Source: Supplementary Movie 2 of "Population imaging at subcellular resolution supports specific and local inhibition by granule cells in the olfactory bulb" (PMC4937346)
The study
The authors use multiphoton calcium imaging through a window over the olfactory bulb of living adult mice to record many granule cells, small axon-less inhibitory interneurons, while odors are delivered to the animal.

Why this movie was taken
It is an example recording at the level of granule cell bodies during one odor, ethyl tiglate, apparently without any drug (a separate movie uses bicuculline). The main experiments used anaesthetised mice. Cells were labelled by AAV2/9 carrying dTomato and the calcium sensor GCaMP3 (brighter when calcium rises). One panel: the first frames show resting fluorescence in grey; later frames show fluorescence change relative to rest in colour, from blue to red, redder meaning a greater increase (reddest about 25%). Clock in seconds at bottom right, 0 s = odor onset; a red dot at top right marks odor delivery (5 s in the methods). Imaging was typically at 4 Hz. Field about 300 x 300 µm; no scale bar.

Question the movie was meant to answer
Does fluorescence in the granule cell layer change around odor delivery, and if so where, when and in how many cells?

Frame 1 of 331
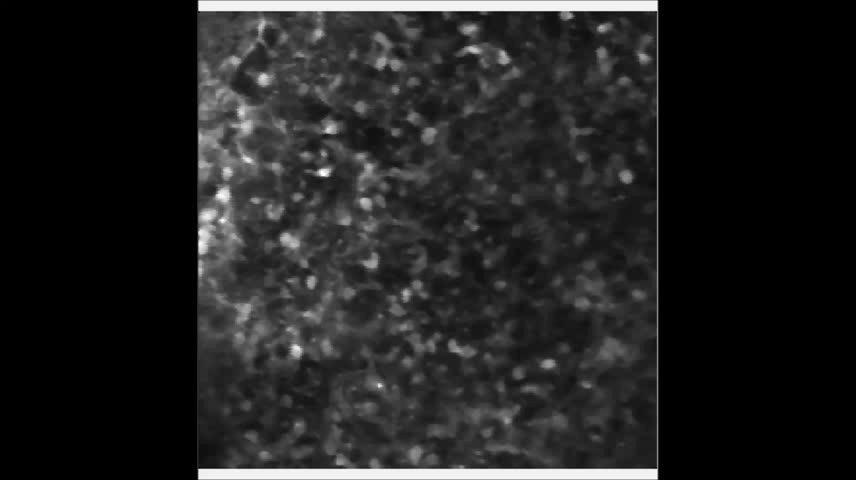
The olfactory bulb's granule cells are at rest here, or at least no odor response can be read yet. These small GABAergic interneurons have no axon. They send an apical dendrite up to the external plexiform layer, where its spines form two-way synapses with mitral and tufted cells: glutamate from those output neurons excites the granule cell, and the granule cell returns GABA onto them. Piriform cortex and other brain regions also drive granule cells through deeper synapses. Odor input can therefore raise granule cell calcium through synaptic receptors, voltage-gated channels and spikes, and GCaMP3 reports that rise with a lag.

The labelled somata appear as scattered, compact bodies, roughly 8–10 µm across given the stated field size, some in small clusters as is typical of this layer. Hazy signal between them probably comes from dendrites and out-of-focus cells, while dark gaps are probably unlabelled cells and, where elongated, blood vessels. A few somata have dim centres, consistent with sensor kept out of the nucleus.

Brightness varies widely between cells and is stronger along one flank, but resting GCaMP3 reflects viral expression and depth as well as calcium, so bright cells are not necessarily active. The test is which cells rise above their own baseline when ethyl tiglate arrives.

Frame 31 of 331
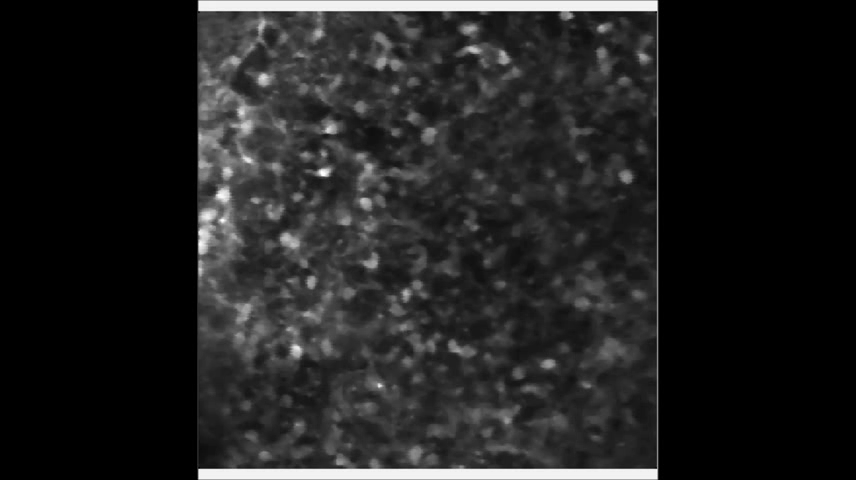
The granule cells show no calcium event in this stretch: every soma I can follow, including the dim ones on the weakly labelled side, keeps the same brightness and position. That steadiness should not be read as silence. Live GCaMP3 recordings normally flicker and shift slightly with breathing and pulse, and no running clock or odor mark is visible yet, so this is probably a single or averaged resting image held on screen.

The frames therefore serve as the anatomical reference, showing where labelled cells lie and how bright each is before the odor. They cannot tell us whether granule cells fire spontaneously at rest, or how much ongoing input they receive from mitral and tufted cells or from cortex. Because later changes are expressed relative to rest, a dim cell could still show a large response.

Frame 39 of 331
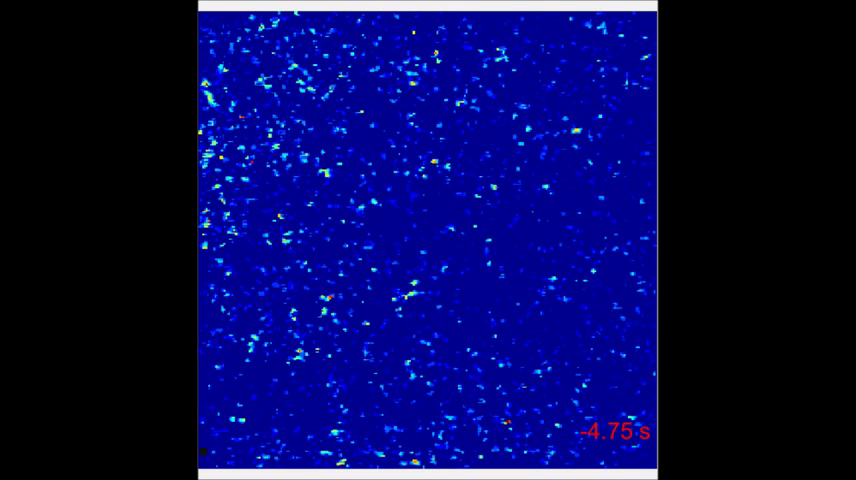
Nearly five seconds before odor onset, the granule cells show no coordinated calcium rise: most of the layer sits at the bottom of the scale. The clock first appears now, at -4.75 s with no odor mark, which supports the earlier reading that the grey image was a held reference.

The scattered increases are mostly smaller than a soma, so they are probably detector noise rather than whole-cell calcium signals. A few lie on labelled somata and could be spontaneous activity, driven by ongoing mitral/tufted or cortical input, but one time point cannot show this. Specks are denser along the strongly labelled flank. Photon noise alone should give larger fractional changes in dim areas, so slight tissue movement across bright edges, dendritic activity or the way the change was scaled may contribute.

This is the background an odor response must exceed, by filling somata and persisting across frames. Decreases may be hidden, since rest appears to lie at the bottom of the scale.

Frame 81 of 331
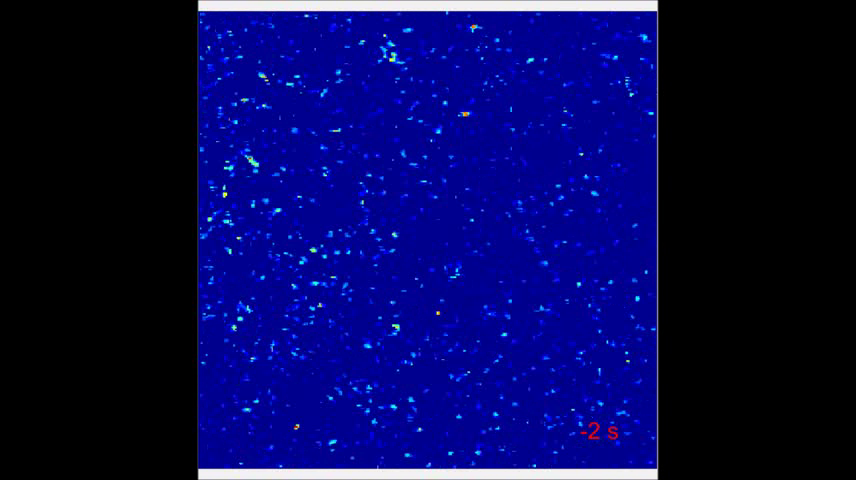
The granule cells stay at baseline through -2 s: no soma shows a convincing, sustained calcium rise, and the layer shows no shared wave before the odor. The small increases reshuffle between views a quarter to half a second apart, and no site holds its place over successive samples. A burst of spikes should usually outlast that, because calcium clearance and GCaMP3 together stretch a burst over several hundred milliseconds. This weakens my earlier suggestion that some specks on somata were spontaneous activity; most are probably noise, including the few near the top of the scale.

The scatter roughly halves between -4.75 and -2 s, on the dimly labelled side as well as the bright flank. A decline shared by the whole field is more likely a settling of the recording, such as early bleaching, than one group of granule cells falling quiet.

The cells may not be silent. GCaMP3 often misses single spikes, and calcium confined to dendritic spines need not reach the soma. In other work, anaesthetised granule cells spike sparsely and awake ones more (PMC7873091), so a quiet baseline would fit if this mouse was anaesthetised.

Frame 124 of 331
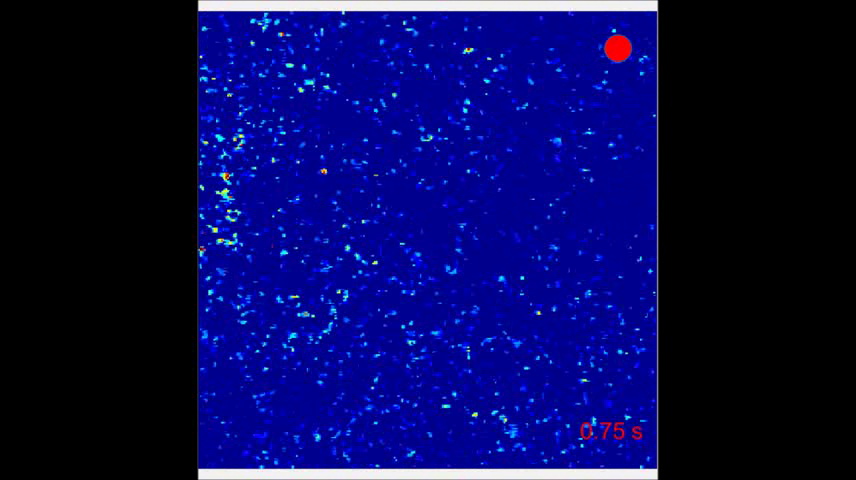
The granule cells have now had odor for about 0.75 s with no response across the layer; most of it stays at the pre-odor level, and 0.25 s looks much like the last seconds before onset. The one candidate is a patch on the strongly labelled flank, where increases crowd into a band a few somata long at 0.75 s, some near the top of the scale. It was not there at 0.25 s, and is denser than the earlier scatter.

A local onset would be plausible: inhalation, receptor neuron firing and mitral/tufted excitation must come first, and GCaMP3 adds its own lag. Neighbouring granule cells could share input from the same active output neurons. However, the band is broken into pieces smaller than somata and seen at one time point, in the area that flickered most before odor, so slight movement of bright tissue could also produce it. It counts as a response only if the same cells fill in and stay raised.

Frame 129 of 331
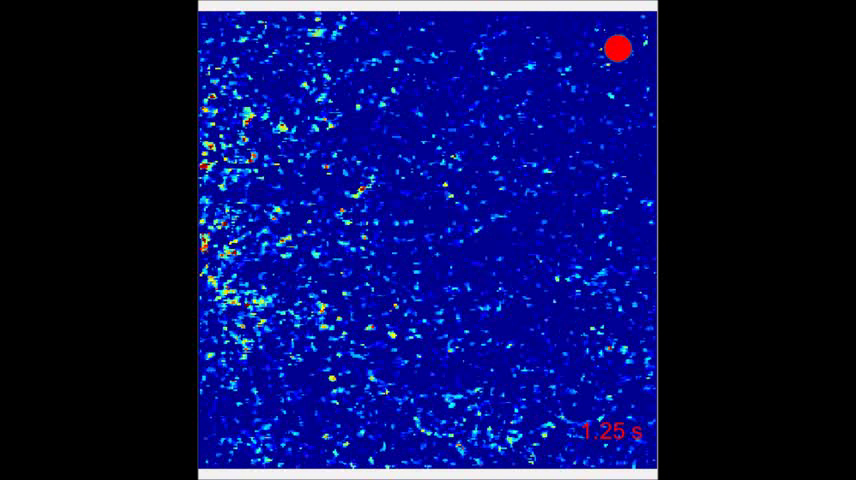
The granule cell layer is probably beginning to respond to ethyl tiglate as a whole. From 1 s calcium increases become denser, and by 1.25 s they cover about four times the area they did before odor. The strongly labelled flank shows this most, spreading from the narrow band into neighbouring tissue with about a fivefold gain, but the dimly labelled side also roughly triples from a very low level. The shared start makes a common odor drive more likely than random noise, and the flank's lead probably owes much to its brighter label, because specks already followed resting brightness before the odor.

Mitral and tufted cells excited by the odor would depolarise many granule cells through their dendritic spines, and accumulating calcium plus GCaMP3's slow rise could explain the gradual growth. Few somata fill in, and individual hot spots still mostly shift between samples, so which cells respond is unclear; part of the diffuse signal may come from dendrites. The increases do not favour one side of bright structures, which argues against a simple sideways shift, but a change of focus with breathing remains possible. A rise outlasting several breaths, centred on the same somata, would favour calcium.

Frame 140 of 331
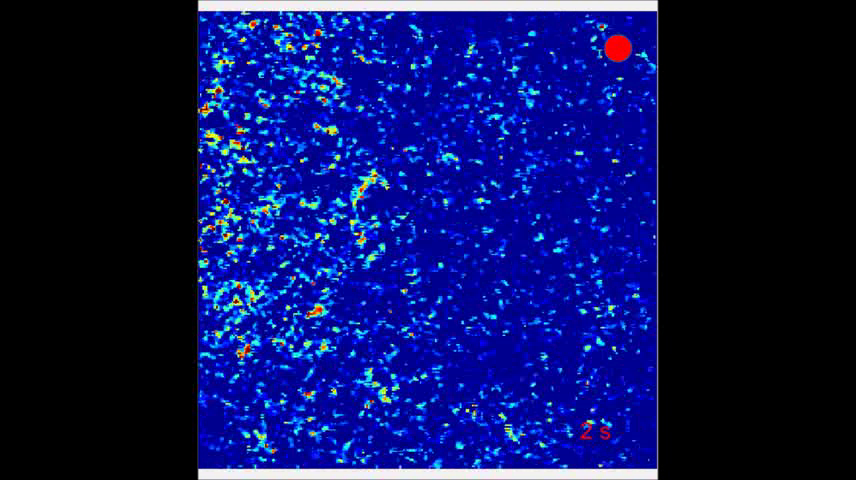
Some granule cells, or their dendrites, now probably hold raised calcium through the second second of odor, while the rise across the layer keeps building at each sample. On the inner edge of the strongly labelled flank, one elongated site stays raised in all four samples from 1.25 to 2 s, growing from a spot to a strip longer than a soma. Two smaller sites nearby also recur, one weakly at first and one from 1.5 s. Such persistence favours sustained odor-driven excitation, with GCaMP3's slow decay bridging spikes or synaptic inputs, over photon noise.

The outermost flank pauses at 1.5 s and then becomes denser, but tissue farther in fills steadily, so the layer's build-up is fairly smooth. Many hot spots still shift, including a branched patch prominent at 1.75 s but largely gone at 2 s.

The strip could be a dendrite or adjoining cells, but by 2 s it curves around a dark gap, so a shifting vessel or cell edge remains possible. The dimly labelled side also rises, to about five times its pre-odor area though still sparse. Weak label there could hide much of an equal response, so a weaker drive cannot be inferred.

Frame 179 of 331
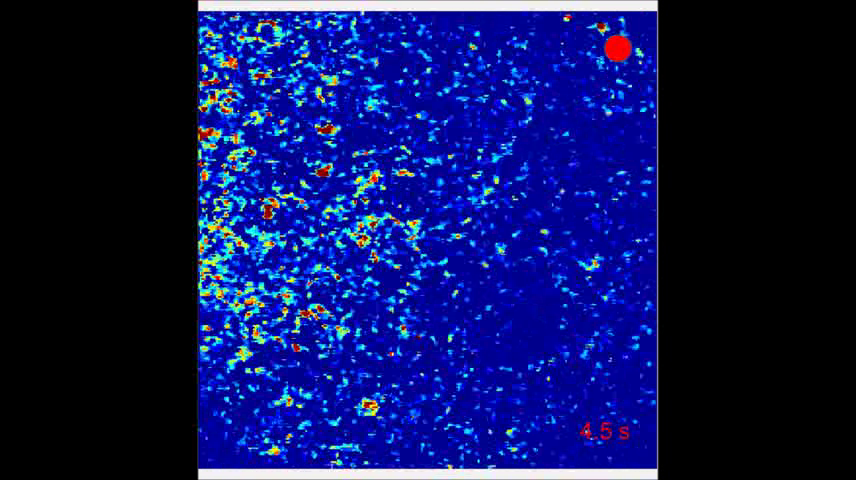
Individual granule cells now show a convincing response to ethyl tiglate. Three compact somata on the strongly labelled flank rise almost together at about 2–2.25 s, reach the top of the scale and stay there through 4.5 s. One of them lies along one side of a dim-centred soma, so it may be that cell's cytoplasm or a neighbour. Roughly 40–90 sites, soma-sized or smaller, hold fixed positions depending on how strictly persistence is judged; none did before odor. This outlasts a single GCaMP3 transient, so mitral/tufted excitation, perhaps with cortical feedback, is probably renewing calcium, which would support GABA release onto those output neurons.

Timing and strength differ between sites. One low on the flank weakens at 3.75 s but does not shut off. Another, below the main cluster, is already raised at 2.25 s and strengthens by 4.5 s. On the dimly labelled side a handful of sites become fixed, some from 2.25–2.75 s, so visible responses are sparse there rather than absent.

The earlier strip fluctuates but stays raised at its lower end. Beside it, an arch joins a compact patch to a smaller one farther out along a thin process faintly visible at rest, so calcium is probably rising in a dendrite there.

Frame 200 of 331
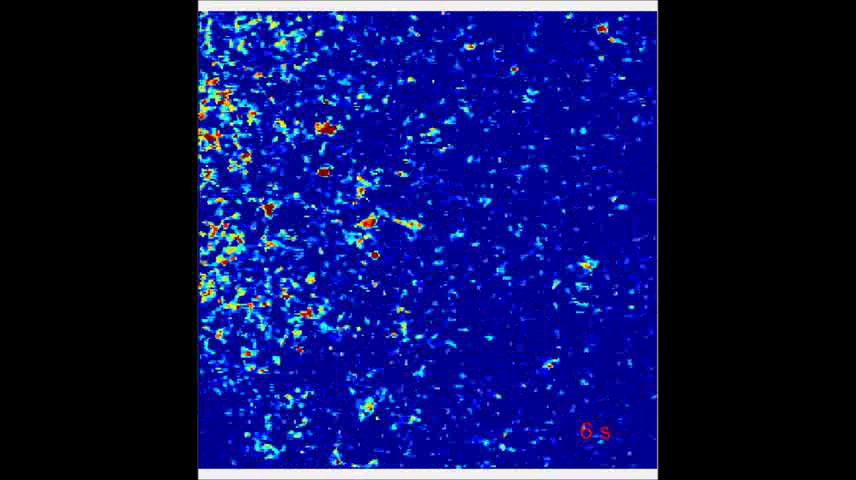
Several granule cells keep their calcium high after ethyl tiglate is turned off. The odor mark is last on at 5 s and gone at 5.25 s, yet three compact somata on the strongly labelled flank stay near the top of the scale through 6 s. GCaMP3 decay alone should have dimmed them visibly, although clipping at the top could hide some decline. Lingering odor, continued mitral/tufted firing or slow granule cell depolarisation could sustain them; in slices, such depolarisations need NMDA receptors and are carried by TRPC1/4 channels (PMC7701096).

Other signals fall: the diffuse flank activity thins unevenly by 6 s, and a soma-sized site low on the flank weakens, as if weaker inputs or dendritic calcium subside first. On the dimly labelled side, a site at the far corner recurs in every sample from 5.25 to 6 s and a few others come and go, so cells do not switch off together.

The arch on the flank's inner edge also recurs beside its stable patch. It keeps to the same thin process though its width and continuity vary, which fits calcium persisting in a dendrite as well as in somata.

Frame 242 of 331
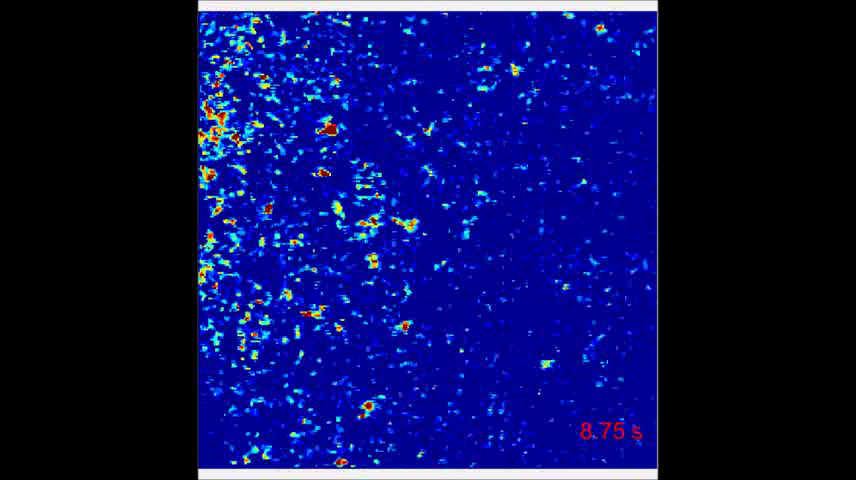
Several granule cells keep their calcium raised for almost four seconds after ethyl tiglate ends. The three compact somata on the strongly labelled flank recur in every sample through 8.75 s, still near the top of the scale, although two cover less area at the end. GCaMP3 decay cannot plausibly carry the signal this long, so continued excitation is likely: residual odor, mitral/tufted afterdischarge, cortical feedback or slow intrinsic depolarisation. A lasting tissue shift could also hold fixed spots above rest, so a later return to baseline would matter.

The persistence is not confined to that cluster. A soma-sized site low on the flank recurs throughout and is strong at 8.75 s, so its earlier weakening was fluctuation rather than shut-off. Two small sites on the dimly labelled side also recur, varying in strength.

Diffuse flank activity is sparser overall by 8.25–8.75 s, but not smoothly: a dense band at 7.75 s is largely gone in the next sample, probably movement or brief dendritic activity.

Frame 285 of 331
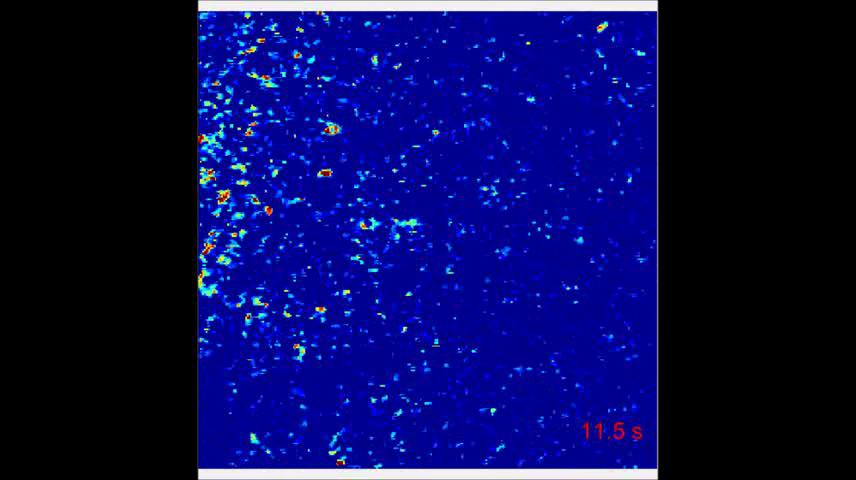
The granule cell response is now winding down, but unevenly from cell to cell. The three compact somata on the strongly labelled flank still recur at 11.5 s, 6.5 s after odor offset. The uppermost has lost part of its saturated core, while the middle one shrinks to a speck near 10.75 s and then recovers, so that dip is fluctuation rather than shut-off. The site low on the flank holds to about 10.75 s and is largely gone by 11 s, as is one of the two sites on the dimly labelled side; the other persists at the far corner.

Diffuse activity and most inner-edge patches also thin, probably as lingering mitral/tufted drive wanes and dendritic calcium clears. The outlying patch on the thin process is an exception and keeps recurring. Cells that stay raised may get stronger input or have slower intrinsic depolarisation; if they are spiking, inhibition could outlast the odor.

This partial return favours calcium over a lasting tissue shift, though slow drift could still contribute at the sites that remain.

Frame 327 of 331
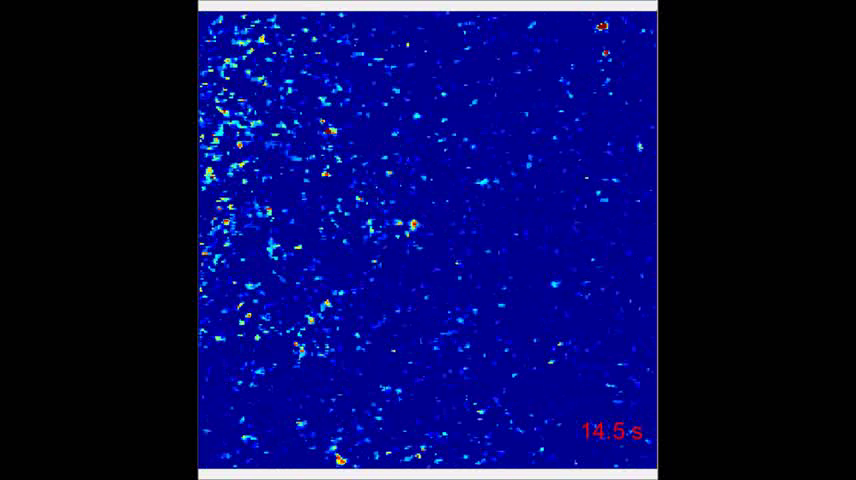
The granule cell response keeps fading 9.5 s after odor offset, but each cell follows its own course. The uppermost of the three compact somata stays near the top of the scale through 14 s, then covers less area at 14.5 s. The middle one collapses between 11.5 and 12 s and returns only as a speck, and the third is reduced to small, intermittent spots. This staggered decline suits excitation that wanes at different rates in different granule cells, perhaps through unequal mitral/tufted input or slow intrinsic depolarisation; the movie cannot separate these.

Diffuse flank activity is weaker than at 11.5 s, though patches still flare. The far-corner site drops out at 13 s, flares at 13.25 s, weakens and is strong again at 14.5 s, so it may be firing intermittently or moving slightly through focus. The outlying inner-edge patch also keeps recurring, with parts of the thin process beside it.

Full return to rest is not shown. The late increases now lean slightly toward one side of bright structures, as a small drift would make them, so some remaining sites could be held above baseline by movement.

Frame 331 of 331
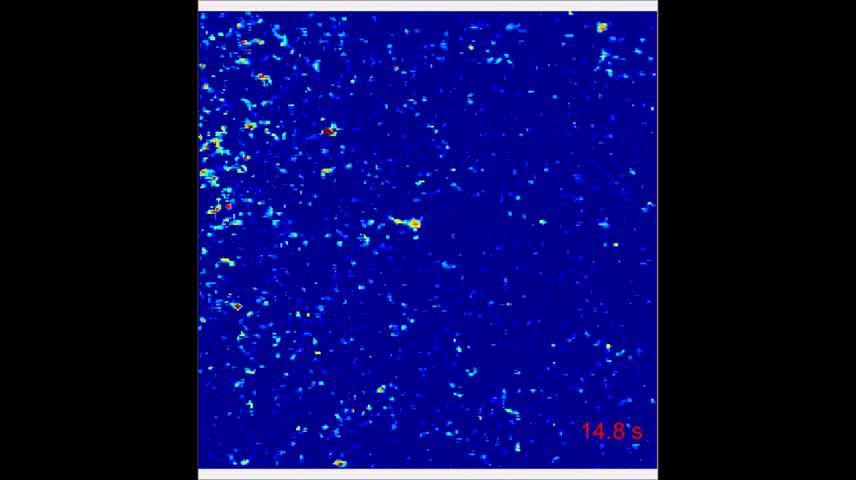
The granule cells have not all returned to rest when the recording ends, 9.75 s after odor offset; raised signal still covers about twice the area it did just before odor. Only one new sample separates this view from the last, so most of the reshuffled specks are flicker. The sites that hold are more informative: the uppermost compact soma stays near the top of the scale, while the middle one remains a weak speck, so these neighbours still differ. The far-corner site is weaker but present, which is within its earlier fluctuation.

The outlying inner-edge patch also persists, joined to a short, thin extension. This is not a new link: the same line has lit up, whole or in fragments, since the odor, and it follows a process faintly visible at rest. A dendrite with a thicker part or a soma at one end is the likeliest reading, though slight movement could now add to its signal.

Overall, ethyl tiglate was followed by a layer-wide calcium rise, with dozens of fixed sites and staggered recovery, that in some cells far outlasted the odor. Sustained synaptic drive or slow intrinsic depolarisation could explain this, but a single trial without full recovery leaves slow drift possible at the remaining sites.

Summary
Granule cells are axon-less inhibitory neurons. Mitral and tufted cells excite their dendritic spines, which return GABA, while cortex also drives them; GCaMP3 reports the resulting calcium with a lag. From -4.75 s to odor onset, the layer stayed near baseline, with shifting specks that were mostly noise and thinned everywhere. The odor changed little until about 0.75 s. From 1 s signal rose across the whole layer, most visibly on the strongly labelled flank but also several-fold on the dimly labelled side. By about 2–2.25 s three compact somata had risen almost together to near the top of the scale, and dozens of other sites held fixed positions. The rise was on a plateau from about 2.25 to 5 s. After the odor mark went off (last seen at 5 s), the layer's signal fell irregularly to about half by 8–9 s, while the three compact somata stayed raised through 8.75 s. Their signals then declined separately, and some sites were still raised at about 14.8 s. Renewed synaptic drive or slow intrinsic depolarisation probably sustained the longest responses.

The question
Largely answered for this trial. Fluorescence does change around odor delivery: the layer is quiet at -2 s (frame 81), is rising by 1.25 s (frame 129), and shows many fixed sites by 4.5 s (frame 179). Signal above the display floor covers about 1.3% of the field before odor and 11–12% on the plateau. It rises in every part of the field and at every level of resting brightness, so the flank's dominance probably reflects brighter label as much as stronger drive. Roughly 40–90 sites, soma-sized or smaller, stay raised through most samples from 2.25 to 4.5 s, depending on strictness, against none before odor; at most a handful are on the dimly labelled side. These are sites rather than counted cells, because neuropil, clipping and uneven labelling blur the limits, and decreases may be hidden. Sideways movement does not explain the rise, since the increases favour no one side of bright structures while it builds; a focus change is not excluded. One trial without a blank stimulus cannot prove the odor caused every rise, and small drift may contribute at the last sites.

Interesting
First, some somata stay raised almost 10 s after odor offset, although most sites have lost half their rise by about 11 s. Lasting inhibition of mitral and tufted cells could follow if these cells spike. In a separate recording of granule cell apical dendrites, signal is almost back to baseline by about 8 s, so lasting somatic calcium need not mean lasting input. I am fairly confident of the persistence, but not of its cause. Repeated and blank trials, dTomato as a movement control, and recordings from mitral cells or with NMDA receptors blocked would help.

Second, neighbouring somata rise together but decline differently: the uppermost of the three compact cells remains strong at the end while the middle one is a weak speck. A shared onset with separate endings suggests common odor drive but unequal later input or excitability. I am moderately confident; single-cell traces across trials and odors would show whether each cell's time course is reproducible.

Third, on the flank's inner edge a thin process, faint at rest, lights up along an arch between two patches from about 2.25–3.5 s and still does so in part at the end. It is probably an active granule cell dendrite, so part of the signal between somata may be dendritic and resting brightness need not predict response. My confidence is moderate that it is a process and low on which soma owns it; a higher-magnification stack in the dTomato channel, then dendritic imaging, could test this.

